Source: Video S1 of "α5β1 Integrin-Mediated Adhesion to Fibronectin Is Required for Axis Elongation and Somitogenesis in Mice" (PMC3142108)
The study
The authors examine mouse embryos in which the RGD motif of fibronectin, a major integrin-binding site, is changed to RGE, and ask what this motif does in body axis elongation and somite formation. They also culture tail bud cells on fibronectin matrices.

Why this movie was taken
It is the wild-type matrix condition, paired with a movie of the same kind of cells on an FN-RGE matrix. Fibroblasts on laminin-111 assembled a 3D fibronectin matrix and were then removed by extraction. Tail buds from wild-type E9.5 embryos were dissociated with trypsin, and the single cells were seeded on this matrix in serum replacement medium at 37°C and 5% CO2. Single grey-scale view, apparently transmitted light; no fluorescent marker is mentioned. The caption gives one frame per 5 min for 9 h; the file repeats frames and its distinct-frame count does not match this exactly. Time since seeding, objective and scale are not given for this movie. The black vertical line and green lower edge are not explained.

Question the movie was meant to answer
How do tail bud cells behave on a wild-type fibronectin matrix, in shape, protrusions and contacts with neighbours?

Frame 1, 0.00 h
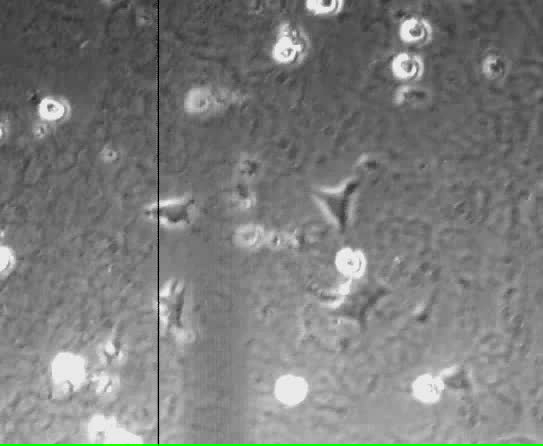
Tail bud cells from the posterior tip of an E9.5 mouse embryo, a mixed population that includes mesodermal progenitors supplying the elongating axis and future somites, are meeting a fibronectin matrix as single cells. Trypsin has cut their cell-cell adhesions and probably some surface receptors, so spreading depends on the receptors that remain or are replaced. In other cells, α5β1 and αv integrins bind the RGD motif, cluster and couple to actin, which allows protrusions to push forward and the cell body to pull against the matrix. Because the fibroblasts were extracted, the substrate should be mainly their cell-free matrix; the mottled background is probably part of it, although no fibrils are resolved. With RGD intact, this is the reference for what cells do when that site is available.

The population is already at mixed stages of adhesion. Several cells are spread, thin and phase-dark, including a three-pointed cell whose concave edges between tapered corners suggest tension between anchored points. Others remain round and phase-bright, so they are thick and little spread; they could be newly settled, weakly attached, dividing or dying. Most cells are separate, but a few round cells touch spread ones. One frame cannot tell whether these are true adhesions or chance overlaps.

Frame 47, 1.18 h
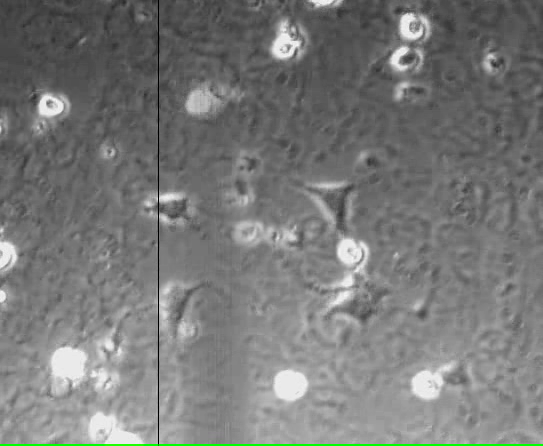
The attached cells are using their grip to probe the matrix rather than travel. The three-pointed cell lengthens one arm, draws it partly back, then extends it again into a longer, thinner point, while its body stays nearly in place. Such a cycle fits actin-driven protrusion competing with actomyosin pulling, the arm persisting when its adhesions hold. Intact RGD probably helps through α5β1 and αv integrins, but this movie alone cannot show that dependence.

A second spread cell sends out a slender, curved process over the later half of the interval, and the star-shaped cell remodels its margin. Meanwhile the three-pointed cell's lower tip and the neighbouring round cell close the gap between them and now appear to touch. This could be an early adhesion, with the tip perhaps pulling on its neighbour, or simply apposition.

Most round cells remain round after more than an hour, so matrix access alone has not made them spread; low viability or damaged receptors are possible reasons.

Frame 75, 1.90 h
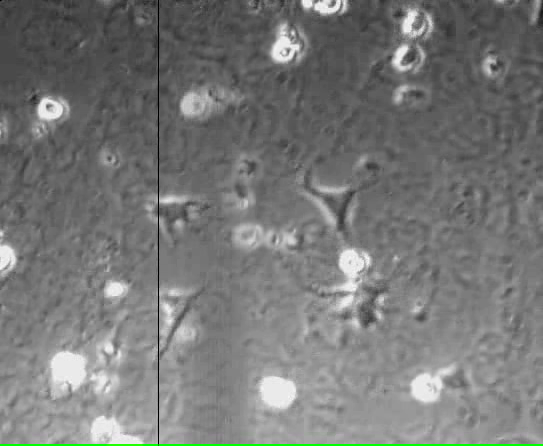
The spread cells are now rebuilding their protrusions at several sites while staying in place, so adhesion is holding the bodies as edges turn over. The compact spread cell grows a pointed process from its lower side from about 1.4 h, then lengthens another at one end. The star-shaped cell does the reverse: it is drawn out with long arms around 1.5-1.7 h, then pulls most of them in, leaving a bunched body with short spikes. Actomyosin contraction after some adhesions release would explain this. The cell with the curved process quickly becomes a narrow, straight-edged form with a long tail late in the interval, as if tensed between distant anchors.

The three-pointed cell extends and bends its upper arm, but the round cell below shifts away from its lower tip, leaving at most a thin link, so that contact was not a tight, lasting adhesion.

A small round cell moves in jumps without visible protrusions, probably drifting or rolling, barely attached. Most other round cells still have not spread.

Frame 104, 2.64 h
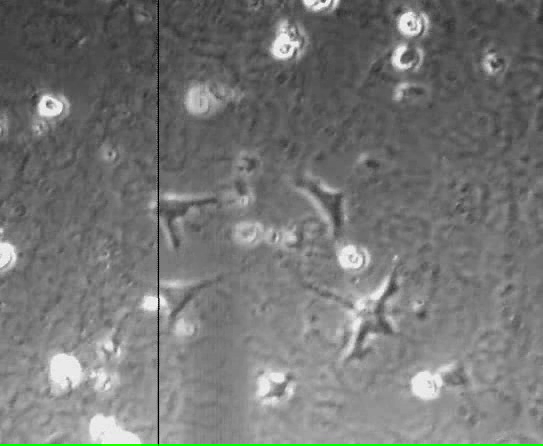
The first clear change in a round cell appears now: the bright, thick cell near the bottom centre shows a dark cleft by 2.03 h and has a thin dark centre with four short corners by 2.64 h. It is probably flattening as new adhesions form, so for this cell rounding was a delay rather than permanent damage. Blebbing or division remains possible, but no daughter cells appear.

The star-shaped cell reverses its earlier collapse. It tries short arms in several directions, then resolves within the last step into a stretched form with two long opposed arms, while one thin process persists throughout, probably a stable anchor. It also parts from the round cell above.

The three-pointed cell loses its right arm, regrows it by 2.38-2.51 h and withdraws it again by 2.64 h; its lower tip re-approaches the round neighbour, so that contact is repeatedly tested. The compact cell lengthens two arms, one nearly reaching neighbouring round cells, while the narrow cell shortens its tail and extends its opposite end.

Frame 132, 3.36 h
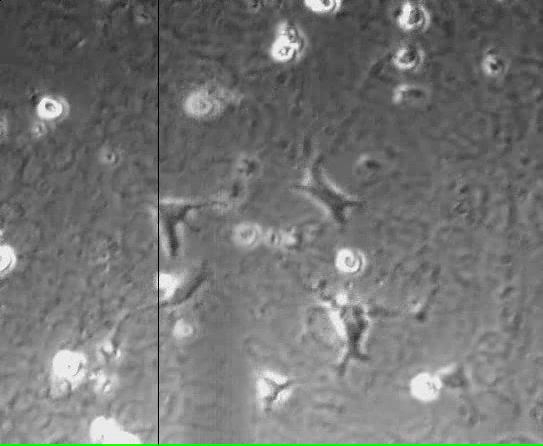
The spread cells now swap their main anchors, so polarity is still provisional. The star-shaped cell holds two long opposed arms until 2.87 h, then loses the upper one by 3.00 h. Its body draws out along the long-lived thin process at 3.13 h, but that process is gone by 3.36 h, so it was a long-lasting anchor rather than the permanent one I suggested. The cell ends turned, with a forked lower end and a thin strand toward a small neighbouring body. Adhesion release followed by actomyosin recoil probably drives these switches.

The three-pointed cell detaches its lower tip from the round neighbour by 2.77 h, sends out a side arm by 3.00 h that later shortens, and splits its upper end. The narrow cell retracts its long arm after 3.00 h as a thin process appears on its opposite side.

The compact cell's arm stays at or near its small neighbours, a more persistent association. The flattening cell briefly rounds again, then forms a three-cornered dark centre: spreading is halting, with no division visible.

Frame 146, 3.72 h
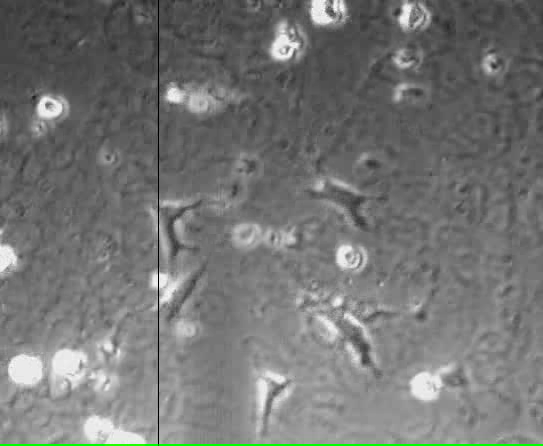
Contractile turnover continues, but spreading is now gaining ground in the late-attaching cell. The flattening cell begins stretching downward by 3.49 h and by 3.54 h has a long, thin arm that it keeps to the end, so its new adhesions probably now bear tension.

The compact cell lengthens its lower arm until it meets the narrow cell at 3.49-3.54 h. The tip stays there through 3.67 h, then pulls back by 3.72 h with a side branch: contact lasting minutes, not stable attachment. Its other arm shortens and re-extends, so its association with the small neighbours is less persistent than I suggested. The narrow cell meanwhile straightens into a spindle.

The three-pointed cell withdraws its upper arm by 3.67 h, leaving a faint strand, probably a retraction fibre, and its body shifts slightly to the opposite side, a small step of net movement. The star-shaped cell swaps its fork for one elongated axis.

A large round cell enters without visible protrusions, probably drifting.

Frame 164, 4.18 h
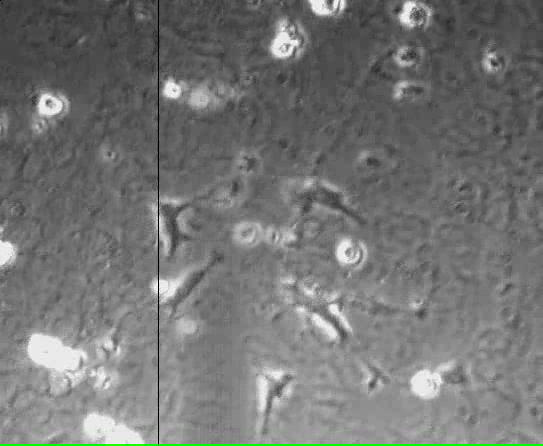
Attachment at one end now lets some cells shift their bodies rather than only turn over arms. The star-shaped cell draws out into a long, straight spindle by 3.87 h and holds it until 4.10 h, its far end becoming a small knob. By 4.18 h the body has recoiled toward its upper end, leaving a small forked tip in place with at most a faint strand between them. The tip's adhesions probably outlasted the contraction, so it is either still tethered or a torn-off fragment.

The three-pointed cell loses its right arm from 3.87 h and moves its body away from that side, ending with a broad, branched front and a tapered tail. This extends its earlier small step and suggests provisional front-rear polarity.

The narrow cell lengthens its upper end, while the compact cell draws in its lower side branch and keeps reaching toward its small neighbours. The late-attaching cell holds its long arm, consistent with firm anchorage.

The large round cell meets another round cell by about 4.03 h without visible protrusions, probably by drifting.

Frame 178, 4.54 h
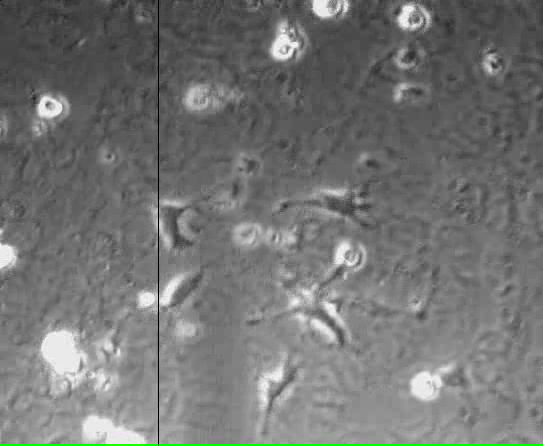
The star-shaped cell's far tip was probably still tethered rather than torn off: by 4.26 h, one or two images after the recoil, a continuous, straight arm again runs from the body to the tip's location, while the forked tip itself has gone. Refilling of a tether too thin to resolve would explain this best, since a fresh arm retracing that line in minutes is less likely, though it cannot be excluded. By 4.36 h that arm is gone too, leaving at most a speck, probably because the adhesions finally released under actomyosin tension. The cell has by then started a thin arm on the opposite side, and another grows toward the round cell above, meeting it by 4.54 h. Whether this forms a cadherin-based contact or merely touches is not resolved.

The three-pointed cell reverses its provisional polarity. It squares off between several anchors at 4.31 h, stays stretched until 4.49 h, then shifts back by 4.54 h, its former front now a long tapered tail and its opposite end branched. Protrusion alone therefore did not fix its direction.

The narrow cell retracts its upper arm after 4.49 h, while the round cell at its lower end separates. The late-attaching cell extends upward while keeping its long lower anchor, and the compact cell keeps its arm near its small neighbours.

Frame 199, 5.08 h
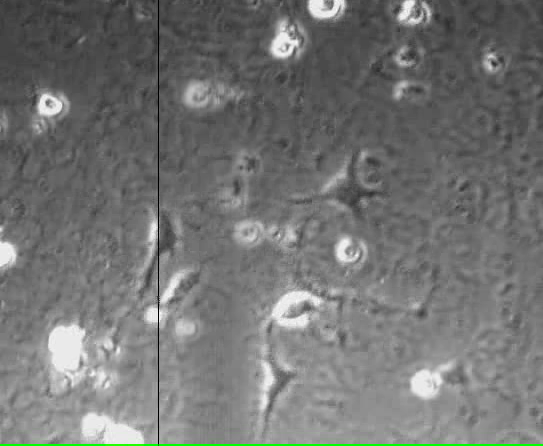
The star-shaped cell now travels by releasing one anchor after another, its body following those that still hold. Its thick lower arm is withdrawn by 4.72 h, leaving faint strands along the arm's former course, probably retraction fibres, while the body moves to the opposite side. By 5.08 h it lies nearly two round-cell diameters from where it was at about 3 h, the largest net displacement so far, so repeated recoil and release have added up to migration over about 2 h. Its arm stays on the round cell above through about 4.8 h but swings free by 4.90 h, so that contact did not mature into lasting adhesion. By 5.08 h the cell is short, thick and bright-edged, consistent with contraction after its adhesions let go. A thin process now bridges it to the late-attaching cell, though which cell made it is unclear.

The compact cell loses its arm toward the small neighbours by 4.82 h, points briefly toward the narrow cell, then between 4.97 and 5.08 h shifts away as a spindle with a long lower process.

The three-pointed cell draws in its tail, leaving a thin remnant, and raises a new arm beside a small round body by 4.90 h, becoming multipolar again. Most round cells remain unspread.

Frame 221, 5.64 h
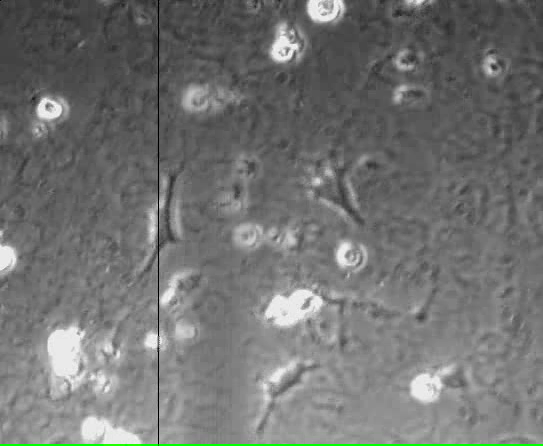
The star-shaped cell divides. It loses its last process and becomes a bright sphere by 5.26 h, stays round through 5.46 h, elongates by 5.54 h and is cleft into two lobes by 5.64 h. This sequence fits mitotic rounding, anaphase elongation and an actomyosin ring closing the furrow, although chromosomes are not resolved and full separation is not yet visible. The thickening I attributed at 5.08 h to contraction after adhesion loss was therefore probably early mitotic rounding. In other cells, integrin adhesions are largely dismantled before division while thin retraction fibres keep the cell tethered; the strands beside this one may do that.

Its bridge to the late-attaching cell is gone by 5.26 h. That neighbour shortens, then re-extends as a spindle with an arm in a new direction. The compact cell sends up a long arm and briefly reaches the narrow cell with a lower one. The three-pointed cell loses its long side arm by 5.36 h, narrows, then becomes three-cornered again.

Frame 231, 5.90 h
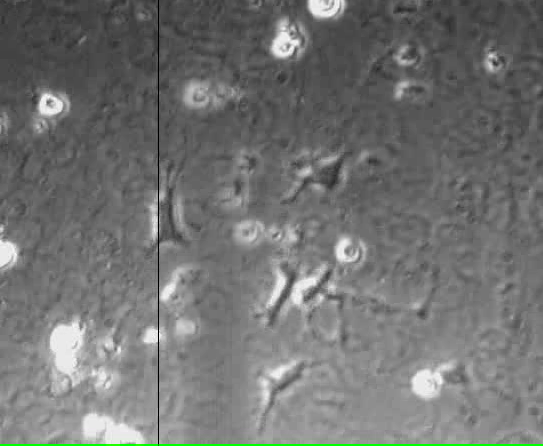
The dividing cell has completed its furrow and its two daughters are re-spreading on the matrix. By 5.72 h each bright lobe contains a thin, dark, elongated region, and by 5.82 h the daughters are distinct bodies lying side by side, with their long axes steeply angled to the line joining them. The daughter farther from the strands is already a narrow spindle with a side spike, while its sister stays thicker and extends a short arm by 5.90 h. Integrins probably re-engage fibronectin as mitotic cortical tension falls. This rapid return contrasts with the round cells that never spread, suggesting their defect is their own rather than the matrix's. The persisting strands may be retraction fibres guiding re-adhesion; whether a midbody still links the sisters is unresolved.

The three-pointed cell loses its tail by 5.72 h and builds a long arm on the opposite side, another reversal. The compact cell withdraws its long lower arm and forks its upper end, while the late-attaching cell keeps its anchors.

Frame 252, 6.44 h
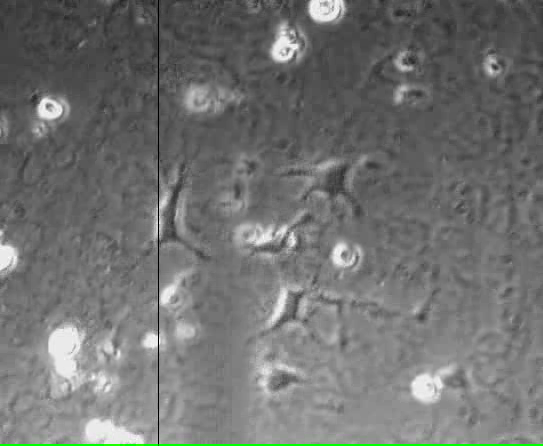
The two daughters now separate by active movement, the fastest displacement of a cell body so far. The narrower daughter covers about its own length in roughly 15 min (5.97-6.23 h), whereas its mother took about two hours to move a somewhat longer distance. It swings its axis by 6.00 h and by 6.08 h reaches the small round bodies nearby, trailing a thin tail to its sister. By 6.26 h the bodies have parted, with at most a faint link; the tail could be a retraction fibre or a stretched midbody bridge. Weak adhesions just after mitosis probably let traction move the body quickly. Once there, it spreads three-cornered, then extends opposed arms, staying against the small bodies to the end, though adhesion to them is unproven.

Its sister elongates, shortens by 6.26 h, then spreads into a four-cornered cell shifted toward the vacated site. The strands persist, so they probably remain anchored.

The late-attaching cell loses its long lower anchor by 6.00 h and stays compact, so that hold was only temporary. The three-pointed cell replaces its lower arm and becomes multipolar, while the compact cell extends a lower arm and its upper fork resolves into one process.

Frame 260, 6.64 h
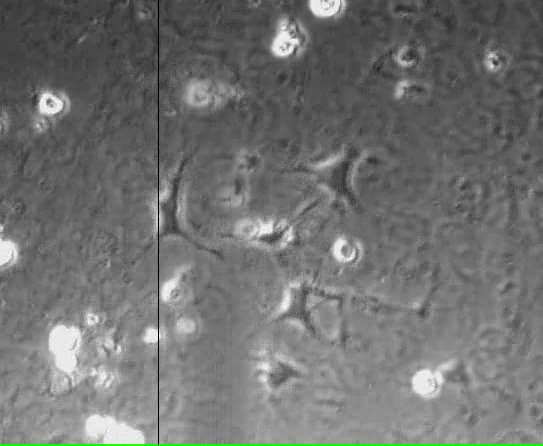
The spread cells are extending and withdrawing arms around bodies that barely travel, so the fast movement that followed division has given way to anchored probing. The narrower daughter stays against the small bodies and becomes strongly bipolar: by 6.54 h its upper arm is a long, straight, thin process aimed at the three-pointed cell, and a fine process emerges on the opposite side, beyond the small bodies. The straightness suggests an arm held under tension by an adhesion at its tip. Meanwhile the three-pointed cell withdraws the short arm facing it and thickens another lower arm. Contact-triggered withdrawal is possible, but no contact is resolved, and this cell often swaps arms anyway.

The compact cell lengthens its lower arm toward the daughter without reaching it. The sister loses most of its tail and extends an arm on the side of the old strands, shifting slightly that way, perhaps using these anchored remnants as a track. The late-attaching cell remains compact, and the round cells remain unspread.

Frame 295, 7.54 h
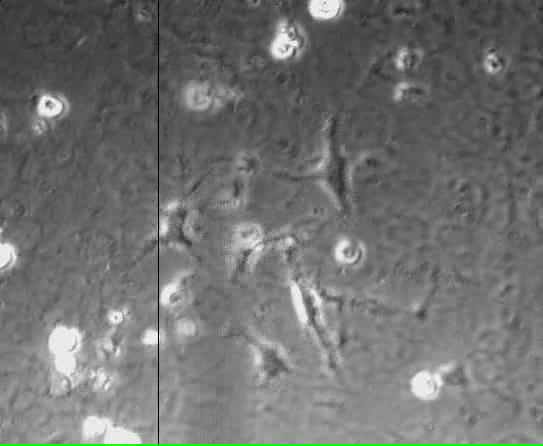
The compact cell and the narrower daughter now form the most extended cell-cell contact so far, then lose it. The daughter withdraws most of its long upper arm by 6.95 h. By 7.08 h a process joined to it points at the compact cell, whose own arm is no longer visible there; a slight gap remains until about 7.23 h. A continuous, taut bridge then runs between the bodies from about 7.28 to 7.51 h. The contraction comes before the break: by 7.44 h the compact cell has bunched and the daughter has drawn in its opposite arm, while the bridge still holds. By 7.54 h it has parted, leaving the compact cell with only thin processes and the daughter with a short arm on that side and a new one opposite. This order suggests that actomyosin pulling by the cells loaded the bridge until it gave way, although tension is not measured. Cadherins may have joined them, but any adhesion was short-lived.

The sister narrows, points toward the daughter from 6.95 h, then stretches into a long spindle by 7.38 h, leaving the old strands in place, so those strands did not fix its direction. The three-pointed cell narrows, then regains several arms, while the late-attaching cell extends an upper arm by 7.08 h and later shortens it. Most round cells remain unspread.

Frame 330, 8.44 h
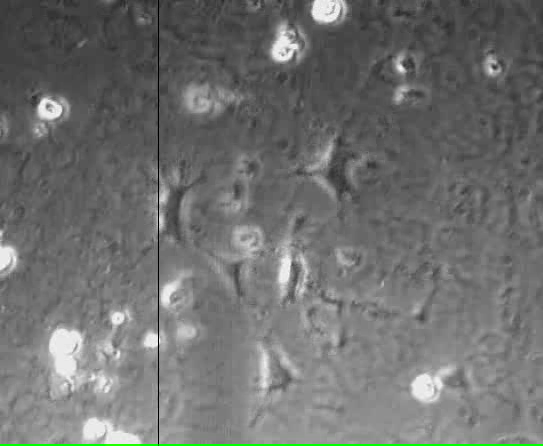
The sister daughter now completes a clear migration step: its front holds while its rear lets go. It stays a long spindle through 8.13 h, then draws upward, its lower tail thinning by 8.28 h and gone by 8.44 h. The shortened body lies nearer its former upper end, about one round-cell diameter from its position at 8.0 h, with a new process ahead. Actomyosin contraction with rear adhesion release would explain this; the old strands stay behind.

The narrower daughter withdraws the arm lying against its sister, sends a thin process toward the compact cell from 8.00 h and shifts away from the small round body by 8.28 h, so that association was temporary too. The process appears to reach the compact cell, itself restretched, probably renewing their lost contact.

The three-pointed cell loses its upper arm by 7.85 h and becomes three-cornered. The late-attaching cell swaps its upper arm for a lower process. A round cell loses its phase-bright rim within one 5-min step at about 8.2 h without spreading; lysis, or detachment leaving debris, is likelier than attachment.

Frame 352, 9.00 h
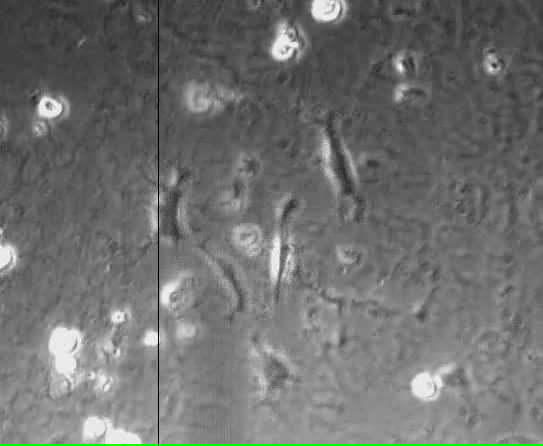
The cells end as they have behaved throughout, firmly enough attached to stretch but renewing most arms and contacts within minutes. The narrower daughter extends a lower process by 8.54 h that meets or crosses an arm from the late-attaching cell, and both have withdrawn by 8.62 h. Its link toward the compact cell is also lost by 8.72 h. By 9.00 h it has drawn away from the round body into a curved spindle, again reaching toward the compact cell. Such brief meetings suggest that cadherin adhesions, if they form, are not stabilised, though contact repulsion is also possible.

The sister regrows a lower tail from 8.54 h, so its earlier rear release did not fix its polarity. It then builds a long upper arm by 8.90 h, and its tail shortens slightly.

The three-pointed cell loses its side arm by 8.54 h and becomes a spindle, probably tensed between its two ends. The late-attaching cell draws in its lower process and becomes squat. Most round cells remain unspread.

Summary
Spread tail bud cells behave as adhesive, contractile units: protrusions, probably actin-driven, anchor at their tips, actomyosin probably pulls between anchors, and release lets the body recoil or follow. Integrins likely link cells to fibronectin, but no molecules are visible here. At 0.00 h a few cells were already spread and multipolar, while most were round. One round cell began flattening at about 2.0 h and was firmly stretched by 3.54 h; most others never spread, and two lost their bright rims without spreading (about 3.3-3.5 and 8.2 h). Until about 5 h most spread cells swapped arms with little net travel, but the star-shaped cell moved nearly two round-cell diameters between about 3 and 5 h. It then rounded by 5.26 h, was cleft by 5.64 h and formed two daughters by 5.82 h, which re-spread within minutes and parted by 6.26 h. One moved about its own length in roughly 15 min, and its sister later advanced about one round-cell diameter with rear release by 8.44 h. Contacts formed and broke throughout. At 9.00 h, both daughters and the three-pointed cell were spindles, still separate, while the late-attaching cell was squat.

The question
Largely, for the few cells that attach. On wild-type matrix they spread into thin three-pointed, star-shaped or spindle forms (0.00, 3.36, 9.00 h), with several long, tapered arms that turn over within minutes to tens of minutes (6.44 h). Neighbours touch mainly through arm tips. The most extended bridge, between the compact cell and the narrower daughter, was continuous from about 7.28 to 7.51 h and broke by 7.54 h, after the compact cell had contracted. No spread cells formed a lasting cluster. In the paired FN-RGE movie no cell is seen to spread or send out long arms over 9 h, and one round cell that appears to divide leaves rounded bodies side by side. This fits a need for RGD in spreading, with the limits of one field each, different imaging contrast and unmatched viability. In fibroblasts on purified fibronectin, RGE nearly abolishes spreading of cells with only β1 integrins but largely spares cells with αv integrins (PMC7737702), so α5β1 is a likely candidate here, untested. Only about five spread cells are followed, most cells stay round, and cadherins are unmarked.

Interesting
1. The strands beside the star-shaped cell lie where its own arms had been: one from about 3.3 h, others after it withdrew its lower arm at about 4.7 h. They outlast its division and both daughters' movement, to 9.00 h. Origin along withdrawn arms favours retraction fibres, which migrating cells leave behind (PMC11473597), but matrix bundled by traction remains possible. Membrane dye with labelled fibronectin would distinguish these.

2. The daughters re-spread quickly and then separate, the narrower one far faster than its mother had moved (5.97-6.23 h). In other cells, focal adhesions are dismantled at mitotic entry (PMC9106588), so division may reset adhesion and polarity, briefly favouring movement. The sequence is clear, but it is one division. Tracking many divisions with a histone marker and a paxillin reporter, against non-dividing cells, would test it.

3. Most round cells stay unspread, although one recovers late and the dividing cell's daughters re-spread readily. Trypsin damage, death or a different cell identity could explain this, and the lost bright rims make death likely for some; the matrix alone is an unlikely cause, but local patchiness remains possible. Viability dye, surface integrin staining, gentler dissociation and Brachyury/Sox2 reporters would separate these explanations.

